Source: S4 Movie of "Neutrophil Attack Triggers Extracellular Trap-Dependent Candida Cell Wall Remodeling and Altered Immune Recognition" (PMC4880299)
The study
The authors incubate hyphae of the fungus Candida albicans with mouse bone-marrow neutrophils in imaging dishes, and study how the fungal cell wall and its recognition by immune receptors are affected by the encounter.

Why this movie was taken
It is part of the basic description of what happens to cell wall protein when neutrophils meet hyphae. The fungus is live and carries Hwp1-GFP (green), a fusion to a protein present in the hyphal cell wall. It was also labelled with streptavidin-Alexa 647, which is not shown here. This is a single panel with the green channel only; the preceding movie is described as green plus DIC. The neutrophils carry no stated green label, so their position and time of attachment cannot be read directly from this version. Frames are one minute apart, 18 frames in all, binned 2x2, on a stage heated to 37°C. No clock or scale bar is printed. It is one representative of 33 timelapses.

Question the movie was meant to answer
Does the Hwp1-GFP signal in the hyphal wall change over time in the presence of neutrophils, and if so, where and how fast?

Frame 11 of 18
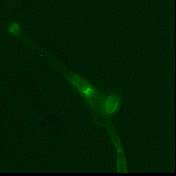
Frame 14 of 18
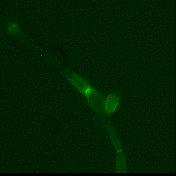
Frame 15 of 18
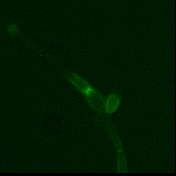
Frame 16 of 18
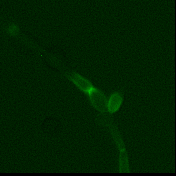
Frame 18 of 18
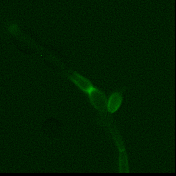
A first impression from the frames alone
The loss stops at a lasting boundary that becomes an abrupt step. Seen: the labelled segment keeps about the same length from frame 10 to the end and moves with the fungus. Its apical limit looks graded in frames 8-10 and much more abrupt in frames 14-18, when both wall edges end at about the same level. From the notes, the first neutrophil rests with its basal edge there. Inference: the damaging agent stays under the cell for at least 8 min rather than diffusing along the wall, perhaps because of a tight seal, cell-surface enzymes or rapid consumption of oxidants. Later focus improvement may contribute to the sharpening.

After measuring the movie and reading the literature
Wall protein loss halts where neutrophil stalls
On one Candida filament, the loss of a fluorescent wall protein advanced with a crawling neutrophil and then held its edge for eight minutes once that cell stopped, but the edge was a gradient a few micrometres wide that did not become steeper, and what keeps it in place was not tested.

What holds the edge in place is untested: no movie carries actin, a diffusible dye or an oxidant probe. The position claim rests on one limit of one neutrophil on one hypha; an independent UV-killed example goes against a fixed limit.

When a neutrophil crawls along a Candida hypha, does wall damage spread beyond it? The green-only file hides the neutrophil, but S3 shows the same field with DIC. One cell slides from near the tip towards the septum in frames 5-8, rounds up at frame 9 and stays. Relative to the pre-attack profile, the midpoint of Hwp1-GFP loss moves from 39 to 32, 24 and 22 px from the septum in frames 7-10, then stays at 21.6-23.1 px through frame 18, within about half a micrometre on a scale inferred from Fig 1. The lasting limit is seen.

The late steepening is not. Raw step sigma is 3.5-4.4 px in frames 10-13 and 4.5-4.8 in frames 14-18; normalised, it is equal or wider late. The edge spans 3-5 um. It looks abrupt because a faint tail clears and focus returns. Against this, 20-80% width drops at frame 11, and both S2 limits narrow as they settle. A milder label step near 26 px existed before contact and adds to the look.

The ordinary explanation fits best for this hypha: covered wall loses label, and loss stops where the cell stopped. The automatic cell edge was measurable only in frames 6-7, where loss onset coincides once and lags once; later cell positions are by eye. Across 3 neutrophils on 3 hyphae, of 4 limits one holds for 9 frames, two hold roughly for 3 frames and one, in S8, creeps outward.

The seal is one inference among several. Wall protein is fixed, so a still edge may be a record of a finished event. Further clearing on the covered side in frames 10-13, at steady focus, hints at continued local activity, but is a few counts above background with no shading control. Surface-bound or short-lived oxidants fit equally well; the paper finds NADPH oxidase and myeloperoxidase important, with weaker loss in gp91phox-/- cells in S5 Fig.

The paper already shows loss at attacked but not unattacked wall, using this hypha in Fig 1E. Nearest separate work (PMC5897098, opened in passages) shows macrophages confining superoxide product inside a stable cuff. What is left is the arrest, width and persistence of one edge.

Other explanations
1. Tight seal or actin cuff confining the agent (about 0.15 as necessary cause; untested): for, macrophages form open frustrated phagosomes with local superoxide product; against, an edge 3-5 um wide is not what a tight seal predicts, exofacial lipids cross the macrophage cuff, and the S8 limit creeps.
2. Agent bound to the cell surface or NETs, or consumed at short range (about 0.5, overlaps with the main reading; untested): for, the paper finds NADPH oxidase and MPO important and proposes NETs hold damaging agents near the wall, and S5 Fig shows weaker loss with gp91phox-/- cells. Not separable from 1 here.
3. Action already over, edge only a fossil (about 0.35): for, fixed protein and a fraying cell in frames 14-18; against, further clearing in frames 10-13, near noise.
4. Visible limit is the pre-existing Hwp1 step (about 0.1 as whole cause): for, step at 25.6-26.5 px in frames 1-4; against, retention also shows the step.
5. Focus gives the late crisp look (about 0.6 as contributor): contrast recovers in the same frames, while fitted width does not fall.
6. Bleaching or shading by the neutrophil (below 0.05 for the main loss): against, adjacent label stays at about 0.7-0.8 and wall vacated by the cell is dark; it may account for the last 1-2 counts.

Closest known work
PMC4880299 (opened): same movie and hypha; loss confined to attacked sites with unattacked wall spared is already reported. Left as new: the front's arrest, its 3-5 um width and its persistence over frames 10-18, in one limit.
PMC5897098 (opened in passages): nearest separate paper. Macrophages hold part of a C. albicans hypha in an open frustrated phagosome bounded by an actin cuff stable for at least 90 min, with superoxide product deposited preferentially inside. Same: stable, local attack on part of a hypha. Differs: macrophages; the passages read do not measure wall protein loss.
PMC12256248, PMC8053999, PMC3694848: search abstracts only, not opened; related setting.

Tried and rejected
Rejected: further narrowing of the fitted step in frames 14-18. Focus as sole control of width (blur test). Pre-existing step as whole cause. Failed or limited: DIC flank detector worked only in frames 6-7; S8 ridge tracking failed in the upper part of frame 16; S2 strip drifted, so positions are good to a few pixels. Not run: matched neutrophil-shading control, no-neutrophil control movie (none supplied for Hwp1-GFP), actin or dye test (no such data). One tool call remained at the first submission and was kept in reserve for filing, so no new measurement was added.

